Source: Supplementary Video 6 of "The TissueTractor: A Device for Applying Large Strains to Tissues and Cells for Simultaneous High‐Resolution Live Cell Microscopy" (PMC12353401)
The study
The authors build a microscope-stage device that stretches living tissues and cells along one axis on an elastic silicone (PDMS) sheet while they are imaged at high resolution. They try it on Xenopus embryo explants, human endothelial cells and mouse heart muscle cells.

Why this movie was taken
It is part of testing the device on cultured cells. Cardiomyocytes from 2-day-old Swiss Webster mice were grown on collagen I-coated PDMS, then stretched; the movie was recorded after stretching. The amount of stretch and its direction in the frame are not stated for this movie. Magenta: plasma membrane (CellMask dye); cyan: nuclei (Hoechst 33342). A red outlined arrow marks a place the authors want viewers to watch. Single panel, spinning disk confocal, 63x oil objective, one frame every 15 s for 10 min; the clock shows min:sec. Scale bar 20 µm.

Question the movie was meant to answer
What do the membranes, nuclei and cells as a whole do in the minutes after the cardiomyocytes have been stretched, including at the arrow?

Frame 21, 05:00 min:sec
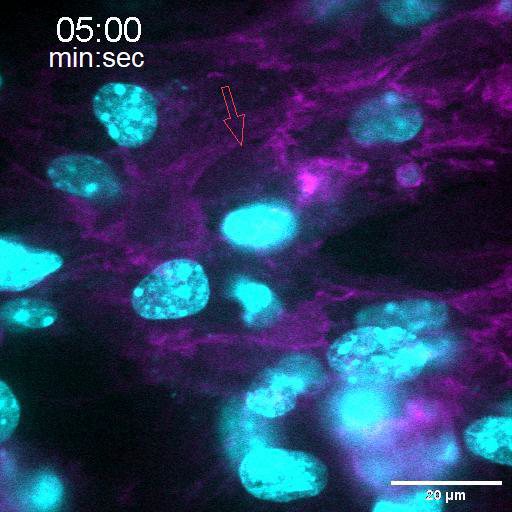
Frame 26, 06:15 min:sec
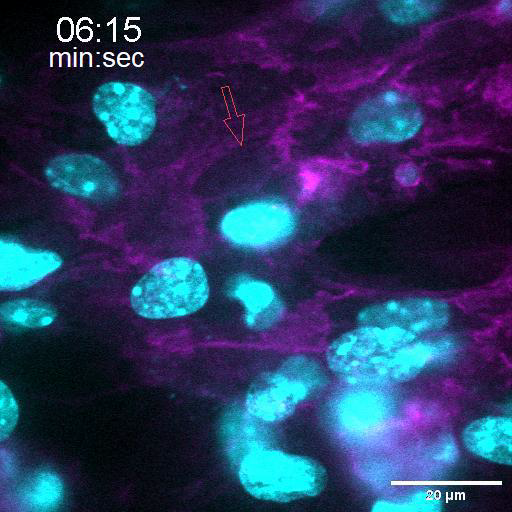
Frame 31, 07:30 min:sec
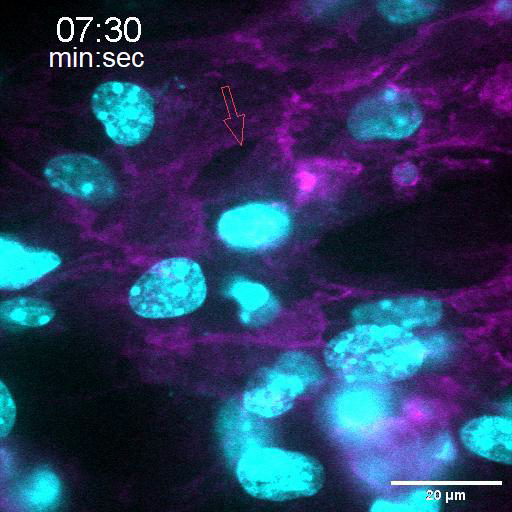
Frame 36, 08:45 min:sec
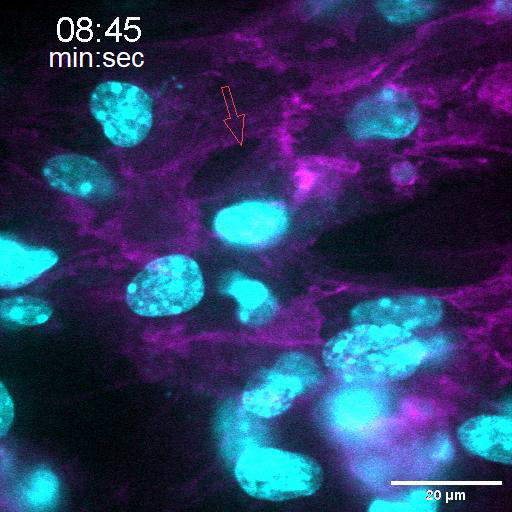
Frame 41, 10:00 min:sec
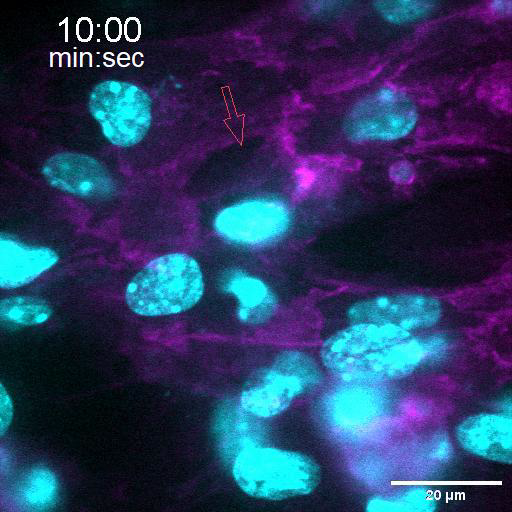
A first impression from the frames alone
Delayed failure: the sheet holds for over six minutes, then tears along its border within about 30 s and slows to a stop. Seen: the border and sheet stay continuous to 06:15. A faint line appears at 06:30, a short slit at 06:45, and a long gap at 07:00 that then enlarges ever more slowly. The upper border stays put while the free edge withdraws toward the bright nucleus. Established: a tensed viscoelastic sheet recoils fast and then slowly when an attachment fails, and adhesive bonds under constant load can fail after a delay. Inference: the failure probably reflects slow bond loss or fatigue under residual stretch plus repeated contraction, not the stretch itself. Both active sets are sampled extended at 06:30 and 06:45, so no contraction is caught pulling at onset, though one could fall between samples. Opening by curvature-limited dewetting of a very thin sheet, as described for tunnels through endothelial cells, is an alternative that also predicts a fast start and a stop.

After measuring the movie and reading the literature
Heart-cell sheet tears minutes into recording
In one field of beating mouse heart cells filmed after stretching, one thin sheet of membrane stayed whole for over six minutes, then tore along its edge within about 45 seconds and kept widening more slowly to the end.

What cannot be tested comes first. There is one tear in one movie, with no unstretched culture, no contraction block, no z-stack, no junction reporter and no stated interval between the stretch and clock zero. The cause is therefore open, and the 'delay' counts only from the start of recording.

The event is real. Beneath the arrow a weakly stained sheet meets a brighter sheet at an arched border. After drift correction all eight border segments stay closed through 06:15. A faint line at 06:30 is suggestive, the slit at 06:45 is secure, and a long gap is present at 07:00. The gap reaches about 27 um2 within 45 s. The far border hardly moves, with about 0.4 um of recoil at the tear centre. Nuclear sharpness shows no step at onset, though it declines slowly throughout, and the neighbouring sheet keeps its brightness. A registered search of the field finds no second tear.

One part of the first reading needs correction. Opening slows 5- to 10-fold but does not stop: area grows from 29.5 to 45.4 um2 between 07:30 and 10:00. The upper-right half has stalled while the lower-left half still widens. A simple exponential beats linear and square-root laws, but where retested a fast phase plus steady widening fits better and the time constant is then unresolved.

On the trigger, eleven nuclei show that the field contracts slightly instead of extending, so a stretch step during recording is unlikely. Frames at onset are in the extended phase, as the reader said, but 15-s sampling cannot exclude a beat between frames. I found no lengthening of the sheet before failure; nuclei on its two sides moved slightly closer. Release of stored tension along a failing attachment remains the best reading. Fatigue by beating is untested, and active or light-induced retraction remains a serious rival.

The source paper marks this site as the membrane rupture site and mentions local tearing, without timing or kinetics. Figure 4E-F shows another field. The text places tearing 'during stretching'; the caption and my tracking indicate after.

The nearest paper I opened reports endothelial gaps that keep increasing after a stretch. Cracking along cell interfaces, viscoelastic fracture of contractile sheets and fast-then-limited tunnel opening are also known. What is left is a single, well-resolved example in heart cells.

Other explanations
(1) Active lamella retraction, or dye- and light-induced retraction, unrelated to stretch: about 20%. For: Hoechst plus CellMask with repeated illumination; contracting field; steady late widening. Against: abrupt slit at a single site, 1 of 1 in the field. Test needed: unstretched and low-light controls; cannot be run.
(2) Cellular dewetting as in endothelial macroapertures: about 10%. For: thin sheet, fast then slow. Against: slit along an existing border, one side nearly fixed, elongated, no stop or resealing by 10:00.
(3) Sheet moved out of the confocal plane: about 5%. For: single plane, floor (23) above void (17-19), slow sharpness decline. Against: no focus step, sharp moving front, neighbouring sheet unchanged. Test needed: z-stack; cannot be run.

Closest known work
Nearest: PMC8396467 (opened). Live stretched endothelial monolayers; gap formation rises about 15-fold right after stretch and increases further over time. Same: gaps still forming minutes after a stretch. Differs: endothelium, population measure every 2 min. LEFT AS NEW: only the cell type and the 15-s course of one tear.
PMC11525174 (opened): epithelial monolayers crack along cell interfaces; stochastic-bond model. Differs: suspended epithelium, ramp stretch.
PMC10008632 (opened): contractile smooth-muscle sheets open holes modelled as brittle fracture of a viscoelastic material, slowing once tension is released. Differs: hours, about 100 um, no applied stretch.
PMC5490010, PMC10959525 (opened): endothelial tunnels, fast opening to a limited size. Differs: toxin-induced, transcellular, resealing.
Eight searches (titles and openings only) showed no delayed post-stretch tear in neonatal cardiomyocytes.

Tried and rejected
Threshold matching of nuclei for drift hopped between nuclei; replaced by templates. A first search for other tears without local registration gave overlay and nucleus-edge hits; repeated with flow registration, it finds this tear and no other. A dark streak right of the arrow tip looked like a starter notch, but it faded before onset (minimum 15 to 39 by frame 26) and the slit began to its left. Inward creep of the border before onset, about 3-4 px by level crossing, shrank to under 2 px by steepest gradient, and recoil of about 5 px shrank to 2 px. A single exponential as full description was rejected where retested.

